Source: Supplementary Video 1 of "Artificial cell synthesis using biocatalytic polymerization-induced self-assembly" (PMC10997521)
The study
The authors use the protein myoglobin to catalyse the synthesis of block co-polymers (PEG joined to poly(2-hydroxypropyl methacrylate)) in water. The polymers self-assemble as they grow, and under chosen conditions form giant unilamellar vesicles (GUVs), which are tested as artificial cells. No living cells are filmed.

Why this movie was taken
It belongs to the tests of the vesicles as microreactors. The sample is GUVs made with myoglobin and no additional enzyme. Myoglobin also has peroxidase activity: with hydrogen peroxide it can convert the substrate Amplex Red into fluorescent resorufin. Substrate and peroxide are supplied from outside. Confocal microscopy; cyan is taken to be resorufin fluorescence, as in the matching figure. No separate membrane-stain colour is evident in the frame seen. Single panel after an opening title card; a clock in seconds is printed top left, reading 300 s in the last frame. The frame interval is not stated. Scale bar 20 µm.

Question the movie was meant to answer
Is there peroxidase activity in this sample, and where and when does fluorescence appear relative to the vesicles?

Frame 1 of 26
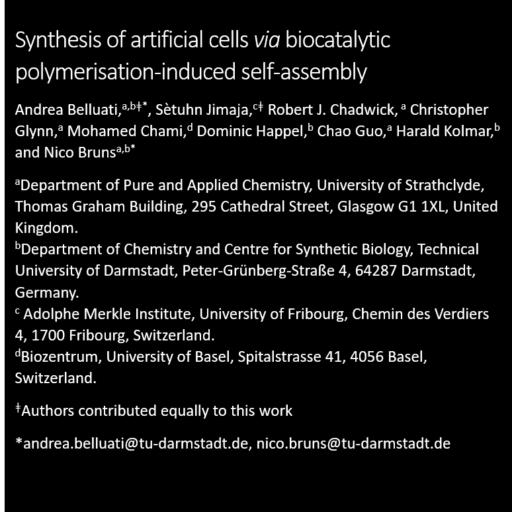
The system is a population of artificial cells, polymer vesicles whose construction depends on a protein. Myoglobin, through its haem iron, catalyses growth of a poly(2-hydroxypropyl methacrylate) block from a PEG chain; as that block lengthens it becomes insoluble in water, and the chains pack into a membrane with PEG facing the water on both sides, closing into giant vesicles. Myoglobin present during assembly can be trapped in the lumen, and some probably stays in or on the membrane or free outside.

The same haem can act as a peroxidase. Hydrogen peroxide oxidises it to a reactive ferryl state, which takes electrons from Amplex Red and yields fluorescent resorufin. Because both reactants are supplied from outside, an enclosed myoglobin can work only if they cross the membrane. The timing of the signal will therefore reflect permeation as well as catalysis, and its location will reflect where resorufin is made, but also where it diffuses or partitions. With no other enzyme added, myoglobin is the expected catalyst, though slow non-enzymatic oxidation of Amplex Red could contribute.

This frame is only the title card, so no vesicles or resorufin can be seen and the starting state of the reaction remains unknown.

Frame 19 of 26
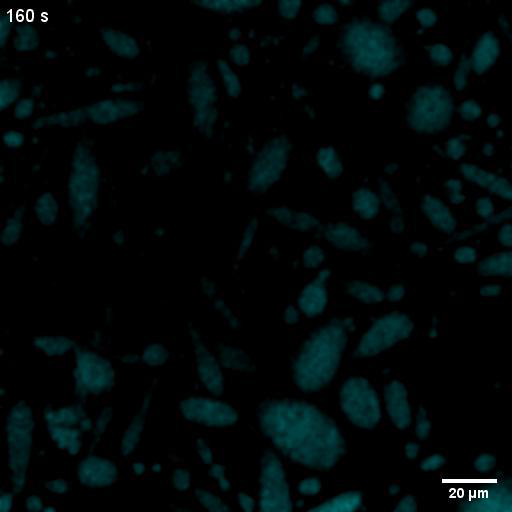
The artificial cells have now accumulated visible resorufin, after a delay that this interval shows. The field is black from 0 to 100 s, a trace appears at the field edge at 120 s, many vesicles are faintly visible at 140 s, and by 160 s they stand out clearly from dark water. The black start may be a real lag while Amplex Red and peroxide arrive and cross the membrane, or slow early production below the display floor. Vesicles across the field appear together, with no clear sweep from one side, and wider ones come up first.

The signal fills round, oval and spindle-shaped bodies up to about 35 µm long and is strongest toward their middles, not at the rim, so it lies in the interiors. The simplest explanation is that both reactants entered and trapped myoglobin oxidised the dye inside. In later work on vesicles made this way, the lumen held roughly 15–20% polymer that slowed and transiently bound a small dye, and myoglobin seemed not to leach out (PMC12078863). Such an interior could hold resorufin made on site, or collect resorufin made elsewhere.

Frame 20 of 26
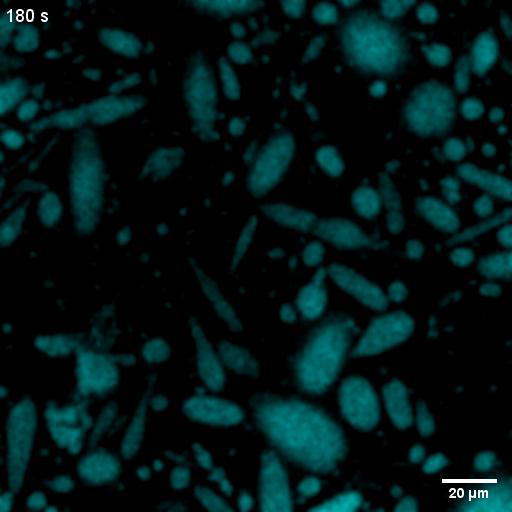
Resorufin is building up rapidly inside the artificial cells: within 20 s every vesicle that can be followed brightens, its signal typically more than doubling, while the water between them stays almost dark. The reaction is therefore still under way, consistent with trapped myoglobin turning over Amplex Red as substrate and peroxide keep arriving.

The interiors brighten throughout, with no visible front moving in from the membrane. A small dye should mix across these lumens in about a second even if polymer inside slows it severalfold, so an even fill is expected whether permeation or catalysis limits the rate. If membrane entry were limiting, small vesicles, with more surface per volume, should fill fastest. They do not: wide vesicles were already brighter and gain as much or slightly more. That speaks weakly against entry as the limit, but small vesicles would also lose dye faster and look dimmer in a confocal section, and slow delivery through the surrounding water would act on all sizes. Uptake of resorufin made elsewhere remains possible.

Many faint spindles and small bodies now stand out, probably as their resorufin becomes detectable.

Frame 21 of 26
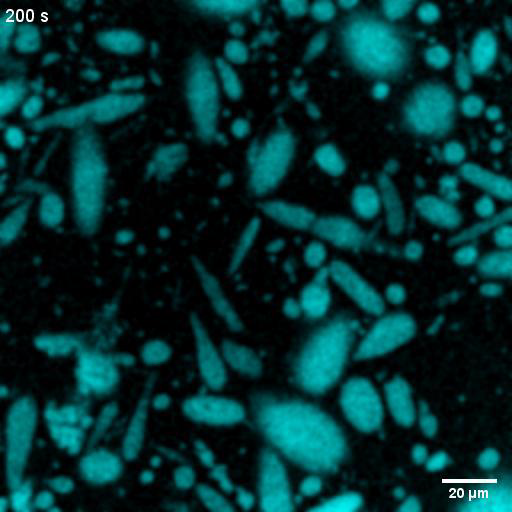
Resorufin keeps accumulating in the artificial cells, with no sign of a plateau: over these 20 s nearly all of them brighten again, by about as much as in the step before, and those that were brighter or dimmer than their neighbours mostly stay so. This fits continued myoglobin turnover, with neither Amplex Red nor peroxide yet exhausted. The water also gains a very faint haze, perhaps a little escaped or externally made resorufin, though out-of-focus light from brighter vesicles could produce it.

The irregular, clumped bodies brighten along with the smooth vesicles. Signal therefore does not require a neat, open lumen; myoglobin held in polymer-rich material, or resorufin partitioning into it, could explain this.

Most large vesicles keep their outlines while drifting slightly, so the ongoing reaction causes no obvious bursting.

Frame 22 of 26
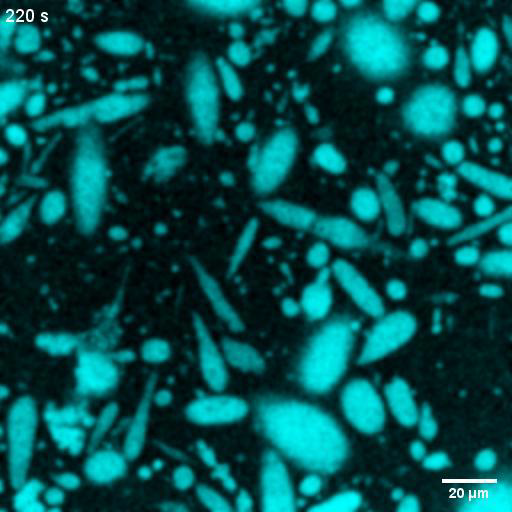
Resorufin production continues through 220 s: nearly every artificial cell brightens again, so reactants are still arriving and neither catalyst nor peroxide supply has visibly failed. The brightest interiors are now close to the display maximum, so an apparent plateau in them from here on could be clipping rather than the reaction ending.

The haze in the water is now clearer, even in gaps well away from large vesicles. That strengthens the case for some resorufin outside, whether leaked or made by free myoglobin, though out-of-focus light still contributes. The interiors remain far brighter, so the dye is being made or retained there faster than it equalises with the water.

Brightness follows width overall: bodies more than about 9 µm wide are roughly half as bright again as those 2–4 µm wide. Small vesicles may lose dye faster, but they also fill less of the optical section, so much of this trend could be optical. Some broad vesicles still stay dimmer than smaller round neighbours, which size does not explain; unequal myoglobin loading or permeability is possible, as is a flattened shape or poor focus. Tapered and clumped bodies keep their forms, with only small drifts.

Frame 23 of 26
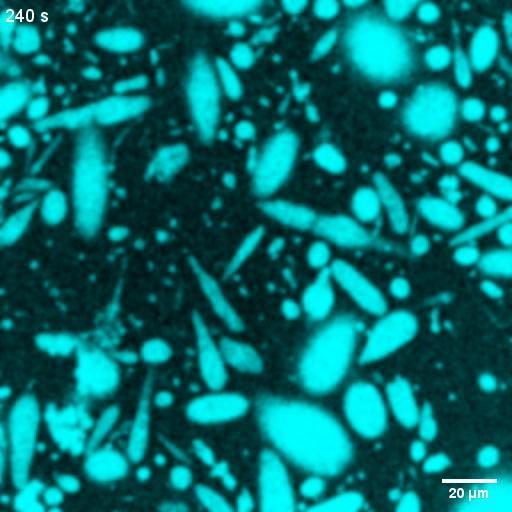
Resorufin is still being made at 240 s, and it is now building up on both sides of the membrane. The best evidence comes from the narrower artificial cells, which remain below the display maximum: they brighten again, by more than twice as much as the water, so Amplex Red and peroxide have not run out. Only the widest vesicles are now at or close to the maximum, and their rates can no longer be compared.

The water brightens fairly evenly, including wide gaps between vesicles. Out-of-focus glow alone should be stronger near bright bodies, yet beyond a few micrometres the water does not dim with distance, so dissolved resorufin is now the likelier source, either leaking out or made outside by free myoglobin or slow non-enzymatic oxidation. Where interiors are clipping, a shrinking contrast with the water would not show that they are equalising.

Two spindle-shaped compartments joined end to end keep a slightly darker seam between them as both brighten. They are probably separate lumens in contact, and the seam gives no sign that the membrane concentrates dye, though it is too thin to judge firmly here.

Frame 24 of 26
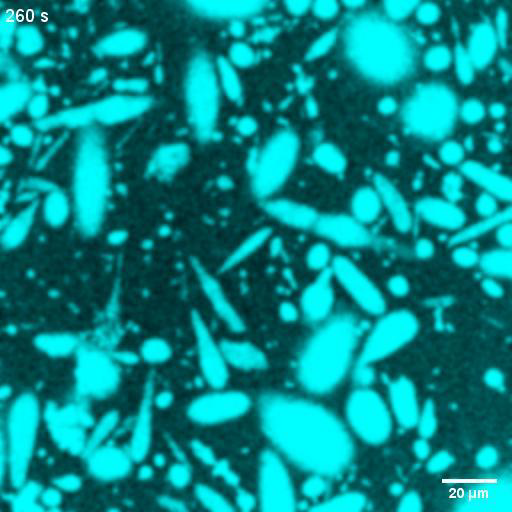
Resorufin keeps building up across the whole sample, and by 260 s the clearest gain is in the water. Even wide gaps far from large vesicles have brightened plainly, so the reaction has not run out of Amplex Red or peroxide. The dimmer angular and spindle-shaped artificial cells also brighten again, but most interiors are now clipped and tell us nothing about rate.

The evenness of the outside signal does not reveal its source. A dye this small should spread over more than 100 µm in 20 s, so leaked resorufin would leave no lasting halo and would look the same as resorufin made in the water by free myoglobin. Sudden rupture is an unlikely source, since no large vesicle empties or collapses.

A small round compartment now sits between the tip of a teardrop-shaped vesicle and its oval neighbour, which has shifted slightly. It probably drifted into the focal plane; budding from the tip is possible, but no intermediate is seen.

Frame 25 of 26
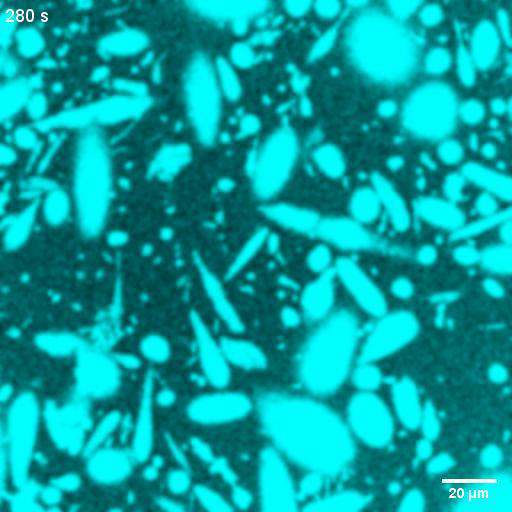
Resorufin keeps accumulating outside the artificial cells through 280 s with no sign of slowing: the water, now the main compartment still below the display maximum, brightens by a step as large as the one before, even in wide gaps. Continued conversion of Amplex Red is the simplest reading, but most interiors are clipped, so release of dye already stored in them could supply part of this rise unseen. The water is slightly brighter in some gaps than others; a dye this small should even out in 20 s, so that difference is probably out-of-focus light from vesicles above or below. Whether trapped myoglobin supplies this dye by leakage, or free myoglobin makes it outside, remains open.

The seam between the two joined spindles has almost vanished, but the step in their outline persists, so saturation hiding a thin partition is likelier than membrane fusion.

The small compartment beside the teardrop tip is now round, sharp and much brighter, while the teardrop keeps its size and taper. That favours drift into focus over the budding I considered earlier. The large vesicles stay intact.

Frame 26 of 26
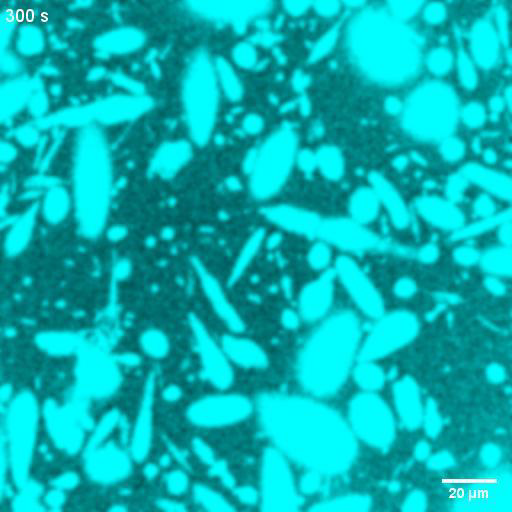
Resorufin is still accumulating in the water at 300 s, with no plateau before the recording ends: the latest step is as large as those before it, even in wide gaps. Amplex Red and peroxide therefore probably remain available, although dye leaking from clipped interiors could contribute unseen. The ragged, clumped body loses most of its internal contrast as it too reaches the display maximum; most interiors can no longer report rate.

A round compartment now sits between a large oval vesicle and its neighbour, where only faint fragments lay before. It probably drifted into focus, since both vesicles keep their size. Large vesicles remain intact, so the outside signal does not depend on visible bursting.

Across the movie, the field was black to 100 s, vesicles became visible at about 140 s while the water was dark, and the water followed from about 200 s. This supports peroxidase activity without an added enzyme, most likely from myoglobin associated with the vesicles. Without a myoglobin-free or peroxide-free control here, it does not prove the catalyst, nor separate leakage from synthesis outside or partitioning into the vesicles.

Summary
Myoglobin builds these artificial cells by catalysing growth of PEG-PHPMA chains that assemble into membranes, and some of it probably remains trapped in the lumen or bound to polymer. Its haem can then act as a peroxidase: supplied hydrogen peroxide activates it, and it oxidises Amplex Red to resorufin. The field is black from 0 to 100 s, with a trace at its edge at 120 s. Resorufin-like signal becomes visible in many vesicles at 140 s and fills their interiors by 160 s while the water looks dark. To 220 s nearly all compartments brighten together, with no front moving in from the membrane; wider ones appear first and stay brighter. A faint haze appears in the water at about 200 s, is clear by 220 s, and rises by nearly equal steps from 240 to 300 s without a plateau. The widest interiors approach the display maximum at 240 s and most do by 260 s, so later rates inside are unknown. Large vesicles stay intact. The external dye therefore needs no visible bursting; it could leak out or be made outside. Small compartments that appeared beside larger ones probably drifted into focus.

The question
The movie answers this mostly for where and when, and partly for the cause. A rise from a black field supports peroxidase activity without added enzyme, probably from myoglobin. Fluorescence appears first within vesicles, faintly at 140 s (frame 18), and becomes detectable outside about 60 s later, at 200–220 s (frames 21 and 22). That order need not mean production began inside: if the dye partitions into vesicles at a fixed ratio, the water would cross the visible threshold later anyway. The display floor also hides any weak signal before 120 s, so the delay is not necessarily a reaction lag. No control here excludes non-enzymatic oxidation, or light-driven oxidation, in which illuminated resorufin promotes its own formation from Amplex Red (PMC7954804).

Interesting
First, resorufin stays concentrated inside intact vesicles, although so small a dye might be expected to escape. In later work on vesicles made this way, dense polymer in the lumen slowed a small dye and transiently adsorbed it (PMC12078863), so binding inside is plausible, as is slow exit through the membrane. Retention is clear here up to 220 s, before clipping; its cause is uncertain. Adding ready-made resorufin to vesicles without peroxide, then bleaching one interior, would separate uptake from synthesis and measure exchange.

Second, many compartments stay spindle- or teardrop-shaped for over two minutes instead of rounding up. Elongated shapes are usual for these vesicles and have been attributed to shear during polymerization, kinetic trapping and polymer composition (PMC12078863). Stiff or viscous membranes, or a polymer-filled lumen, might hold the shape. The persistence is clear, the mechanism a guess. Micropipette aspiration, osmotic swelling and membrane-dye bleaching could test it.

Third, wider compartments are brighter before saturation (140–220 s), the opposite of what membrane-limited entry would predict. Slower dye loss from large vesicles could explain it, but so could thin bodies filling less of the optical section. Some broad spindles are still dimmer than smaller round neighbours, perhaps from unequal myoglobin loading. Confidence in the trend is high, in its cause low. Labelled myoglobin, z-stacks and unsaturated rate measurements in the same vesicles would test it.

